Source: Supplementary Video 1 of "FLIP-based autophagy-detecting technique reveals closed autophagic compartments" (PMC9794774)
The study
The authors work on autophagy, in which membranes enclose pieces of cytosol for degradation, in cultured mouse embryonic fibroblasts (MEFs). They test whether photobleaching a freely diffusing fluorescent protein can help tell closed autophagic compartments from open ones in live cells.

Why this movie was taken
It is part of setting up the assay. One wild-type MEF transiently expresses untagged TagRFP and was treated with 0.5 µM rapamycin, an mTor inhibitor used to induce autophagy, for 3 h. A single confocal view shows TagRFP intensity as a heat map: red is high, green moderate, blue low. The red rectangle, covering about half of the cell, marks the area photobleached at 0 s. The green circle marks the region measured in the bleached area and the blue circle the region measured in the non-bleached area. The printed clock runs from -6 s to 180 s, about 2 s per frame. The scale bar is probably 10 µm, as in the matching figure.

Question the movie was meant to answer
How does TagRFP intensity change over time in the bleached and non-bleached parts of the cell, and is the change the same everywhere?

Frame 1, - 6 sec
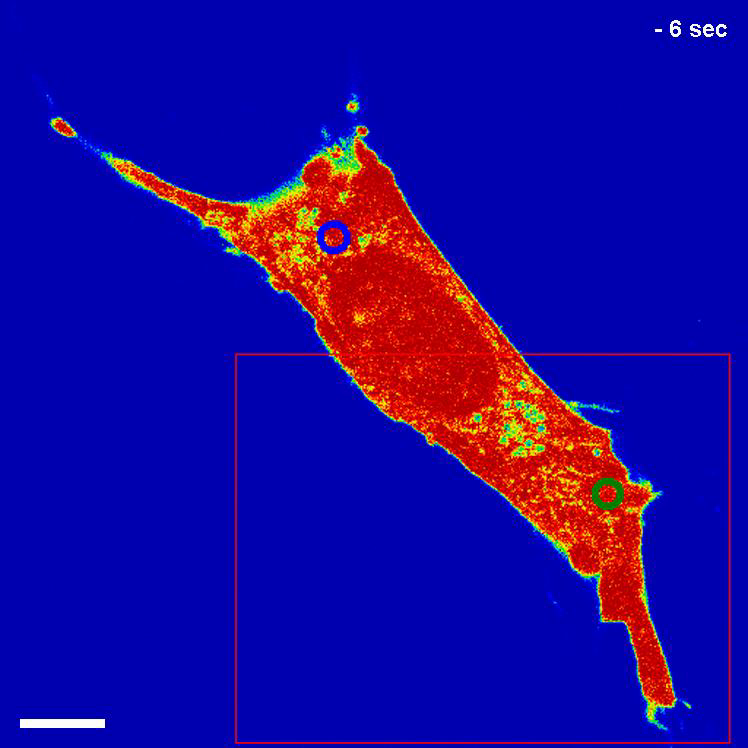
This fibroblast is filled with untagged TagRFP, a roughly 27 kDa protein with no known binding partner in the cell, so it should diffuse through the cytosol and pass slowly through nuclear pores. It thus reports which spaces are connected. The bleach will irreversibly destroy fluorescence in about half the cell, including part of the nucleus. Intact TagRFP should then diffuse in while bleached molecules diffuse out, dimming the other half until the two mix. Across a cell about 100 µm long, that probably takes tens of seconds or more. A sealed autophagosome could not exchange its contents, whereas an open phagophore could, which is the logic of the assay.

Before bleaching, TagRFP is high in both halves and reaches into the long processes, as expected for a pool already spread throughout the cell. The nucleus is slightly brighter and more even than the cytoplasm, probably because cytoplasmic organelles take up volume that TagRFP cannot enter. Round, dim vesicles cluster beside the nucleus, probably endosomes or lysosomes, and finer dim streaks farther out may be mitochondria. Rapamycin should have relieved mTor's restraint on autophagy, but cytosol inside an autophagosome would match its surroundings, so this frame cannot show whether any have formed.

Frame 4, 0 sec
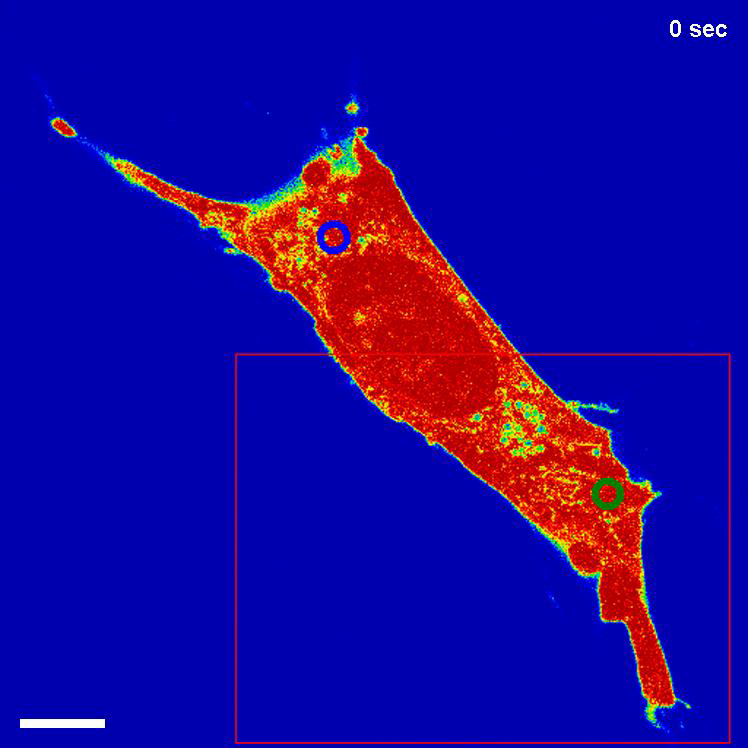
TagRFP is still at steady state: its level holds in both halves of the cell and in the nucleus, with no drop inside the area to be bleached. The frame stamped 0 s therefore shows the cell just before the bleach takes effect. Molecules are presumably diffusing throughout, but exchange in each direction balances, so the movement stays invisible until the bleach makes the two halves different. The steady level also suggests that imaging alone destroys little TagRFP over 6 s, although much of the cell sits near the top of the heat map, where a small loss could be hidden.

The dim vesicles beside the nucleus stay dim and nearly in place, so they are real compartments that exclude TagRFP rather than noise. A small, slightly dim patch inside the nucleus also persists and is probably a nucleolus, whose dense contents leave less room for TagRFP. The cell outline barely changes, so cell movement should confuse the coming measurement little.

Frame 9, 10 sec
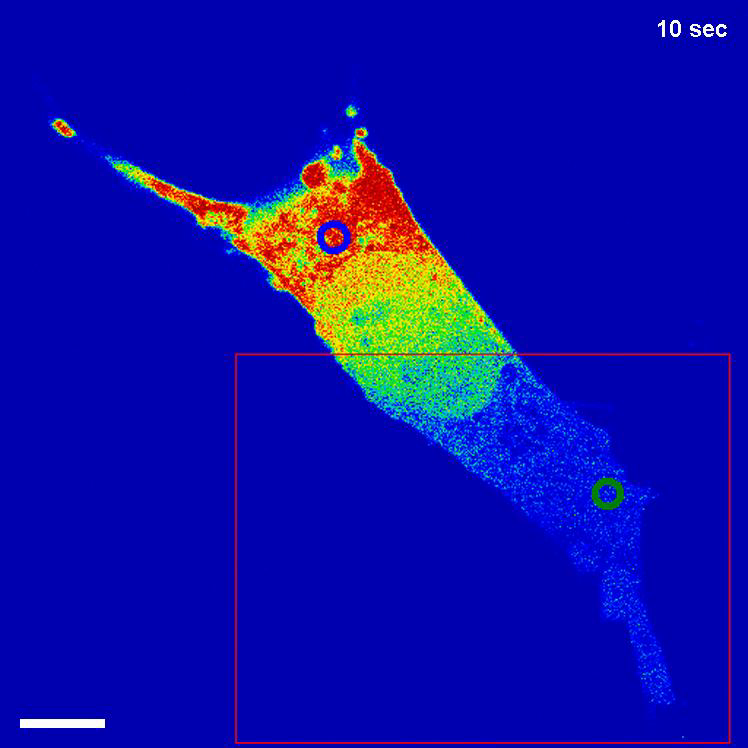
The bleach has destroyed most TagRFP fluorescence in its half of the cell, and exchange with the other half is already under way. The cytosol shows a slope rather than a step at the rectangle's edge: it dims outside the edge and keeps some signal just inside, while the measured bleached region stays very low and the measured non-bleached region stays high. Diffusion over this distance is probably still far from complete.

The nucleus behaves as a partly separate pool. Its bleached end is brighter than the cytosol beside it, and its unbleached end is dimmer than the cytoplasm there, with a step in signal at the nuclear boundary at both ends. TagRFP therefore probably mixes within the nucleus faster than it crosses nuclear pores. Nuclear patches that probably are nucleoli now stand out, having been partly hidden near the top of the heat map.

The small vesicles in the bleached half have lost contrast because the cytosol around them went dark, so this does not show that they filled. A larger dark vesicle, about 2 µm across, now touches the nucleus where the cytosol was evenly bright before the bleach. It probably moved into the optical section during the 10 s gap, or the section itself shifted.

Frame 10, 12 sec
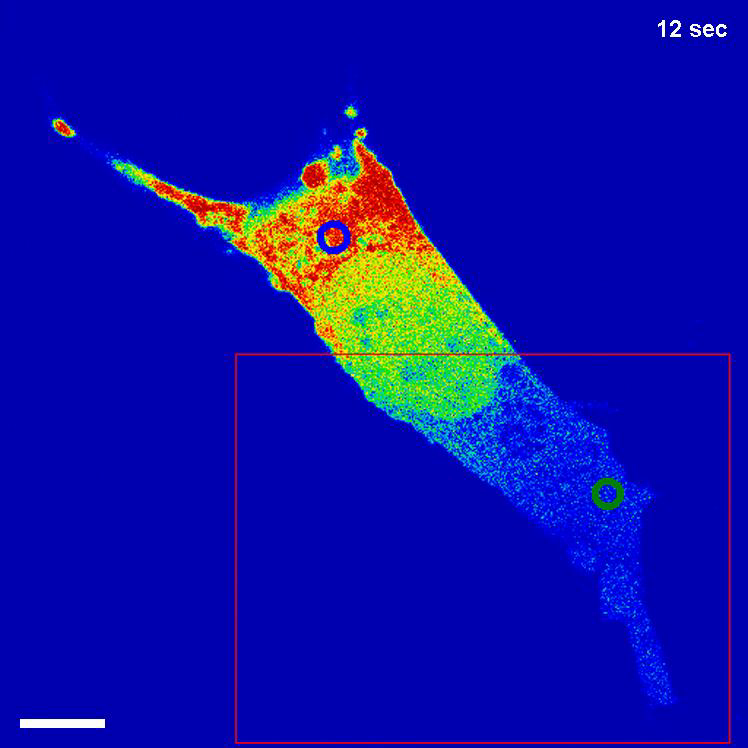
TagRFP is evening out inside the nucleus much faster than across the whole cell. In 2 s the bleached end of the nucleus brightens while its unbleached end dims slightly, leaving a gradient about half as steep. Intact molecules therefore moved from one end to the other within the nucleus. A freely diffusing protein would be expected to cross roughly 20 µm in a few seconds, whereas the much longer cytosol should take far longer.

The nuclear envelope still separates the two pools: the nuclear edge stays sharp at both ends, and at the bleached end the step has grown, so pore passage is lagging behind mixing within the nucleus. In the cytosol, TagRFP advances a little past the nucleus into the bleached half, while the measured bleached region stays very low and the measured unbleached one high. The large vesicle touching the nucleus stays dark as the cytosol around it begins to refill, and the smaller ones start to show again as dim areas. This supports exclusion of TagRFP but does not identify them as autophagic.

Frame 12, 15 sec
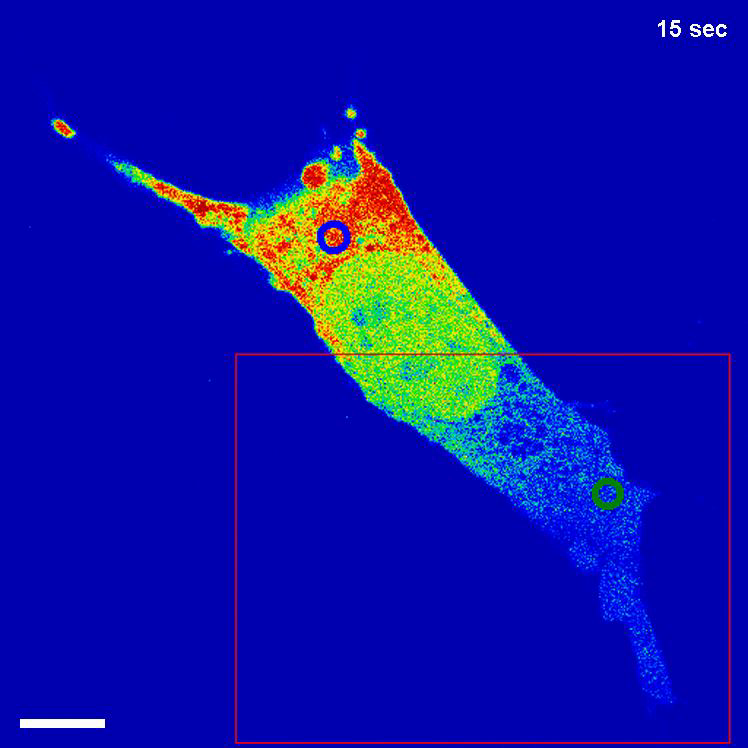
TagRFP has now almost finished mixing inside the nucleus, while the cytosol is still exchanging between the two halves. The nuclear gradient seen at 12 s is nearly gone by 15 s, which fits free diffusion in the nucleoplasm. The probable nucleoli stay dim at both ends of the nucleus, so they hold less TagRFP rather than being leftovers of the bleach.

The nuclear envelope still keeps the nucleus dimmer than the unbleached cytosol and brighter than the bleached cytosol. Pores probably let TagRFP in at one end and out at the other, too slowly to erase either step.

In the cytosol, intact TagRFP spreads farther past the nucleus, and the unbleached cytoplasm dims slightly in return. The wide nucleus probably slows this exchange by leaving little cytosol along its sides. The measured bleached region remains low, and the far process has barely changed. Vesicles beside the nucleus stay dark as their surroundings brighten, so TagRFP is not visibly entering them.

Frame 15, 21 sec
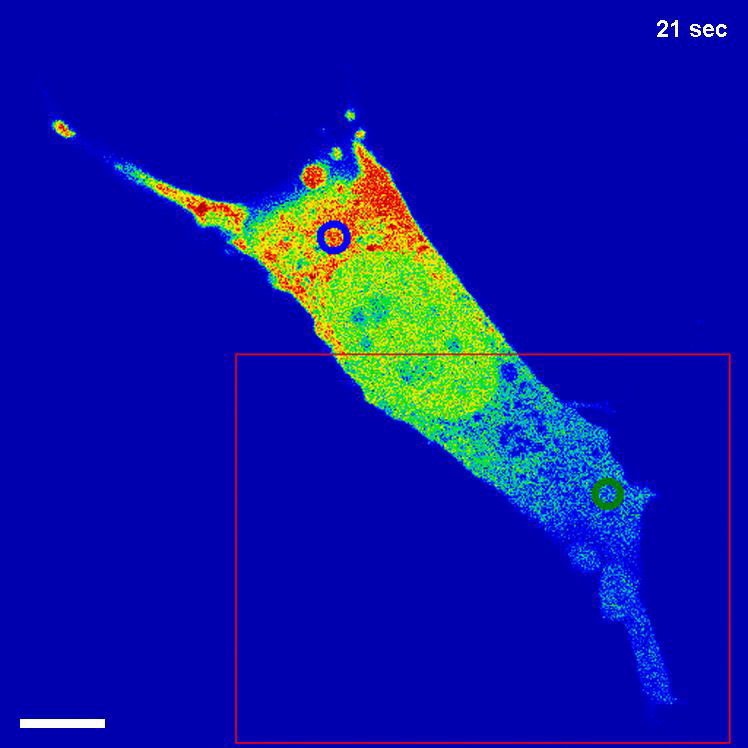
Intact TagRFP is now reaching deep into the bleached half, and the unbleached cytoplasm is paying for it. The cytosol beyond the nucleus brightens steadily from 15 to 21 s, and the signal around the measured bleached region begins to rise, while the unbleached cytoplasm dims most clearly near the nucleus. The far bleached process gains little, as expected for a narrow space at the end of the diffusion path.

Recovery is uneven across the cell's width: one flank beyond the nucleus is brighter than the vesicle-rich side. More TagRFP may be passing the nucleus along that flank, but organelles excluding TagRFP on the other side could also lower its signal.

The nucleus stays nearly level, so import at one end and export at the other probably roughly balance. Its steps with the cytosol shrink mainly because the cytosol changes around it. The large vesicle touching the nucleus remains dark against brighter surroundings, strengthening the case that it excludes TagRFP.

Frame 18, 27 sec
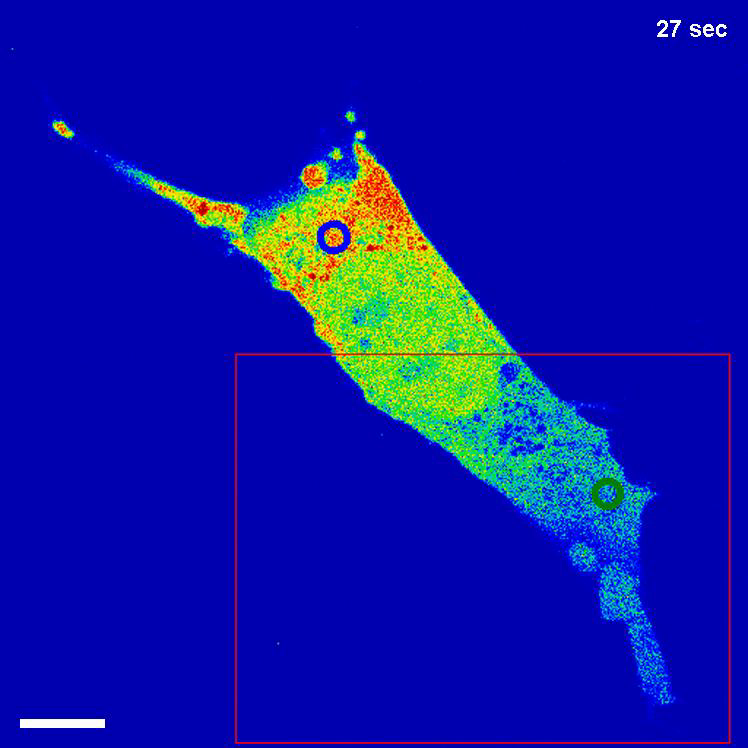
Intact TagRFP is now reaching the far end of the bleached half. From 21 to 27 s the cytosol around the measured bleached region brightens gradually, and the thin process beyond it begins to recover. The rounded swellings at its base brighten too, so they are probably open to the cytosol rather than sealed off. The unbleached cytoplasm keeps dimming, while the far part of its corner and its long process hold more signal, as expected for regions farthest from the exchange.

The nucleus changes little, but its outline fades at the unbleached end and along the brighter flank of the bleached half as the cytosol approaches its level. The step persists beside the vesicle cluster, whose larger members stay dark.

A few small spots in the unbleached cytoplasm near the nucleus stand out more as the cytosol around them dims. They may be closed compartments or aggregates holding unbleached TagRFP, but this frame cannot tell which.

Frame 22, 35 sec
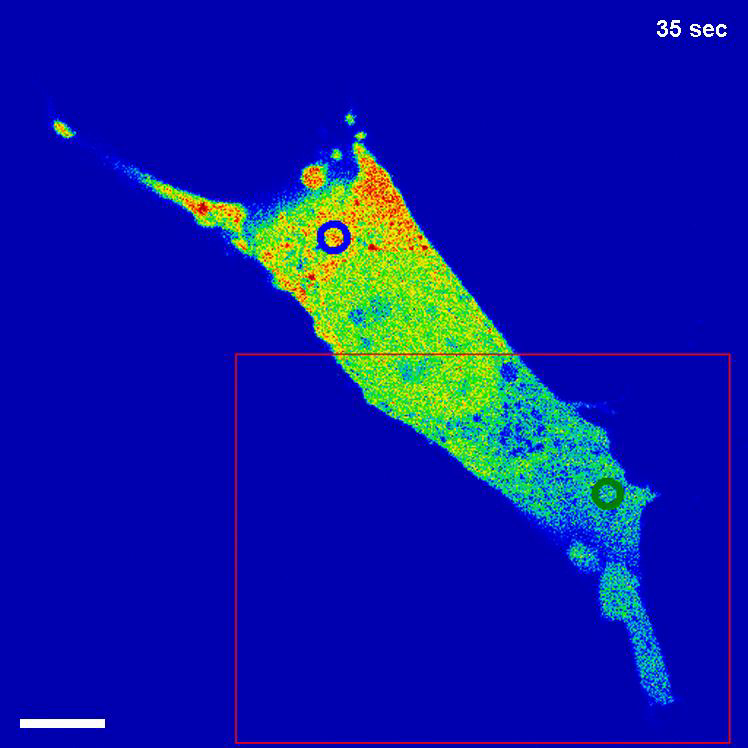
TagRFP exchange continues, with the recovery moving outward: cytosol near the nucleus fills more slowly than before, probably because it is closer in level to its supply, while the far end of the bleached half keeps its pace. From 27 to 35 s the cytosol around the measured bleached region, the swellings and the far process all brighten clearly, and the unbleached cytoplasm, including its corner and long process, dims about as fast as in the previous interval. The swellings at the base of the far process keep recovering, which supports their being open to the cytosol. They look brighter than the thin cytoplasm beside them probably because they fill more of the optical section.

The nucleus holds nearly steady, and along the brighter flank the cytosol now comes close to its level. The step remains beside the vesicles, which stay dark.

A few small spots in the unbleached cytoplasm stay bright and nearly in place as the cytosol around them dims, so they are not simply tracking it. They may be closed autophagic compartments or lysosomes, since TagRFP is known to tolerate acid, but immobile aggregates would look the same.

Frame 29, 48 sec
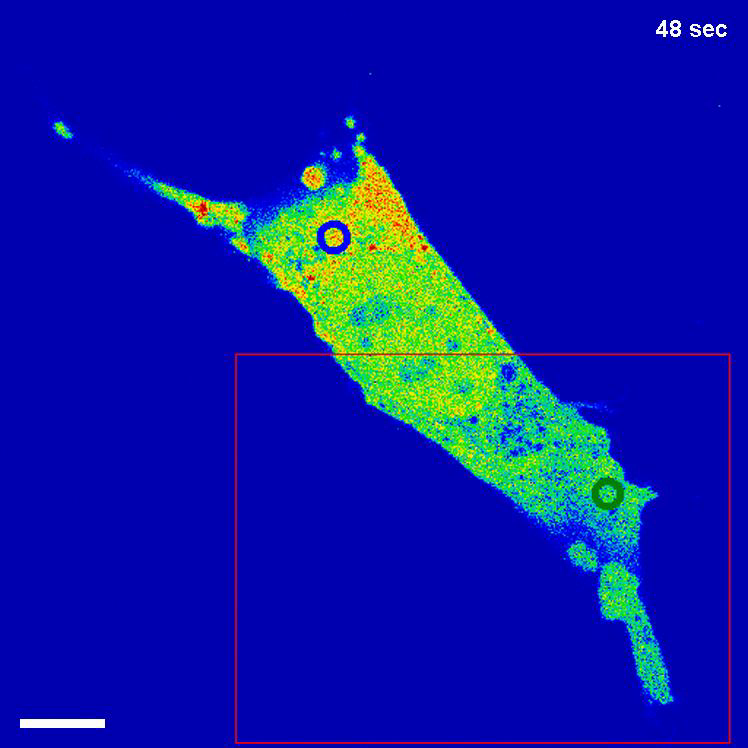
Diffusion is now flattening the TagRFP gradient within the bleached half, while the difference between the two halves narrows but persists. From 35 to 48 s the far part of that half gains fastest: the far process brightens by more than half and now roughly matches the cytosol nearer the nucleus, which is levelling off. The swellings keep pace with the process. The unbleached cytoplasm dims in return, with its corner still highest.

The thin cytoplasm between the measured bleached region and the swellings hardly brightens, although TagRFP must pass along there to fill the process beyond. That stretch is therefore connected, and probably fills too little of the optical section to show its concentration.

The vesicle-rich zone is now dimmer than parts of the cytosol beyond it, although it lies closer to the unbleached supply. This favours organelles taking up its volume over slow delivery of TagRFP there, and the larger vesicles remain dark.

The nucleus stays nearly level, and its outline weakens as the cytosol on both sides approaches its concentration; the probable nucleoli remain dim. Some small spots in the unbleached cytoplasm also keep their high signal, so their TagRFP exchanges little if at all, but closed compartments and aggregates remain indistinguishable.

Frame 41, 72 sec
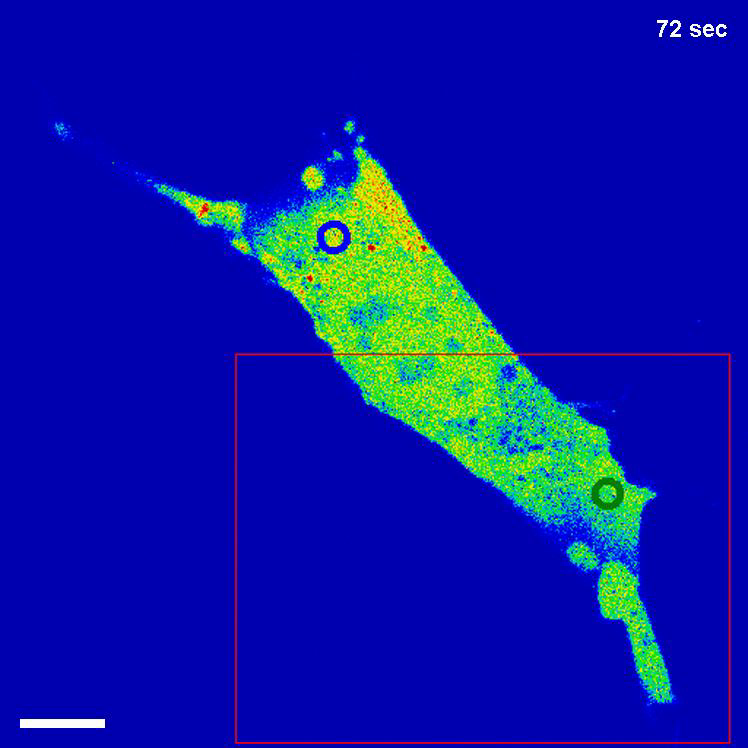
TagRFP is approaching an even level across the cell, and net exchange is slowing: from 48 to 72 s the bleached half gains less than half as fast as in the previous interval. The cytosol around the measured bleached region, the swellings and the far process still brighten, while the unbleached corner dims but remains the highest large area. The nucleus changes little, and its outline is now hard to see except beside the vesicles. That zone still lags behind cytosol farther from the supply, as expected if organelles take up its volume.

The rounded body at the unbleached edge dims along with the cytosol, so it is probably a bulge connected to the cell outside this optical section. By contrast, three small spots in the unbleached cytoplasm stay bright and in place, so their TagRFP is not exchanging freely, whether enclosed or aggregated.

Thin parts of the cell do not follow the mixing. The unbleached margin and the outer part of the long process, including the bead at its tip, fade far more than the corner, while the thin neck before the swellings stays low as the swellings brighten. Loss of intact TagRFP by diffusion cannot be the only cause; these parts are probably thinning or slipping out of the optical section.

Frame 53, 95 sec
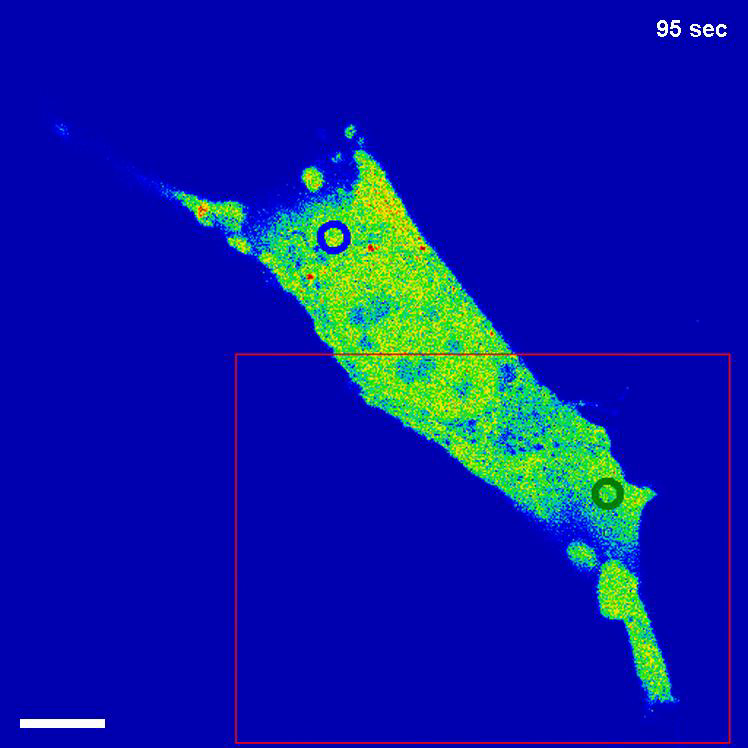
TagRFP is now close to its final distribution, and the small net movement left mainly drains the unbleached end. From 72 to 95 s the unbleached corner dims but stays the highest large area, while the measured bleached region and the far process gain only slightly. Molecules presumably keep diffusing as fast as before, but traffic in the two directions nearly balances.

The nucleus becomes easier to outline again in the bleached half, where it is slightly brighter than the cytoplasm around it. Toward the unbleached end the cytoplasm has fallen to about the nuclear level on one side and stays slightly above it toward the corner. Nuclear excess over the cytoplasm resembles the pre-bleach pattern, so organelles taking up cytoplasmic volume probably explain it better than incomplete pore exchange, although a slight focus change could contribute. The vesicle-rich zone still lags, which fits the same explanation.

The three small spots persist near the same places, so their TagRFP remains trapped or immobile. Thin cytoplasm keeps fading at the unbleached margin and along the long process, and the neck before the swellings in the bleached half starts to dim although the swellings and far process do not. Diffusion cannot explain loss on the recovering side, so thinning or a focus shift is likely.

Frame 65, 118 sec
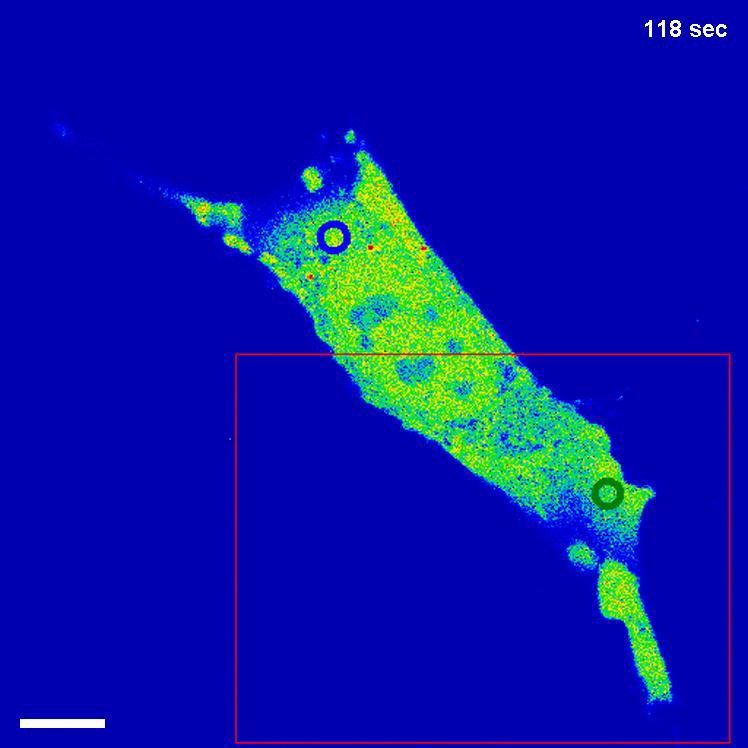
TagRFP is now close to evenly mixed in the thick parts of the cell: from 95 to 118 s the swellings, the far process and the measured non-bleached region hold nearly level, and the unbleached corner loses only a little. Part of the corner's remaining excess may simply be thicker cytoplasm filling more of the optical section. The plateau sits below the pre-bleach level, as expected when a reduced pool of intact TagRFP is shared by the whole cell.

The main change is in thin cytoplasm at opposite ends of the cell. The unbleached margin, the long process and the neck before the swellings all fade, and the measured bleached region dips slightly. Mixing should not lower the bleached side, so the cell is probably thinning there or the optical section is moving off its thin parts.

The nucleus stays level and slightly brighter than much of the cytoplasm, and the vesicle-rich zone stays dim. Because these differences persist as net exchange fades, they probably reflect how much volume TagRFP can enter rather than unfinished diffusion.

The three small spots still keep their high signal almost two minutes after the bleach, so their TagRFP is enclosed or immobile. A bright patch at the base of the long unbleached process fades with that process but stays well above the cytosol beside it, so it is probably leaving the optical section rather than opening to the cytosol.

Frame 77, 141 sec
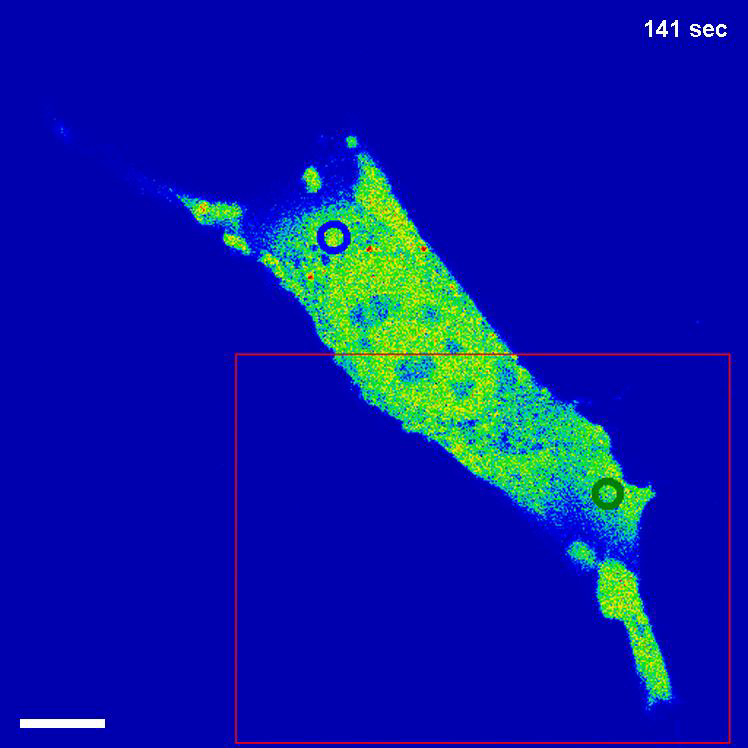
TagRFP has effectively reached its new steady state: from 118 to 141 s the bleached half shows no directional change, and the measured non-bleached region and the unbleached corner are at most marginally dimmer. Molecules presumably still cross the cell in both directions, but with intact and bleached TagRFP mixed, exchange no longer alters the signal. The nearly steady level also suggests that repeated imaging destroys little TagRFP over this interval.

What remains uneven is therefore mostly structure. The nucleus stays slightly brighter than the neighbouring cytoplasm, while the probable nucleoli and the vesicle-rich zone stay dimmer, as expected from how much TagRFP-accessible volume each offers. The thin unbleached margin and the neck before the swellings are now almost dark but have nearly stopped fading. They were almost as bright as the rest of the cell before the bleach, so their present darkness more likely comes from thinning or a focus shift than from their normal share of TagRFP.

The three small spots in the unbleached cytoplasm still stand out in nearly the same places. Their TagRFP has not equilibrated with the mixed cytosol, but this still cannot separate closed autophagic compartments from aggregates.

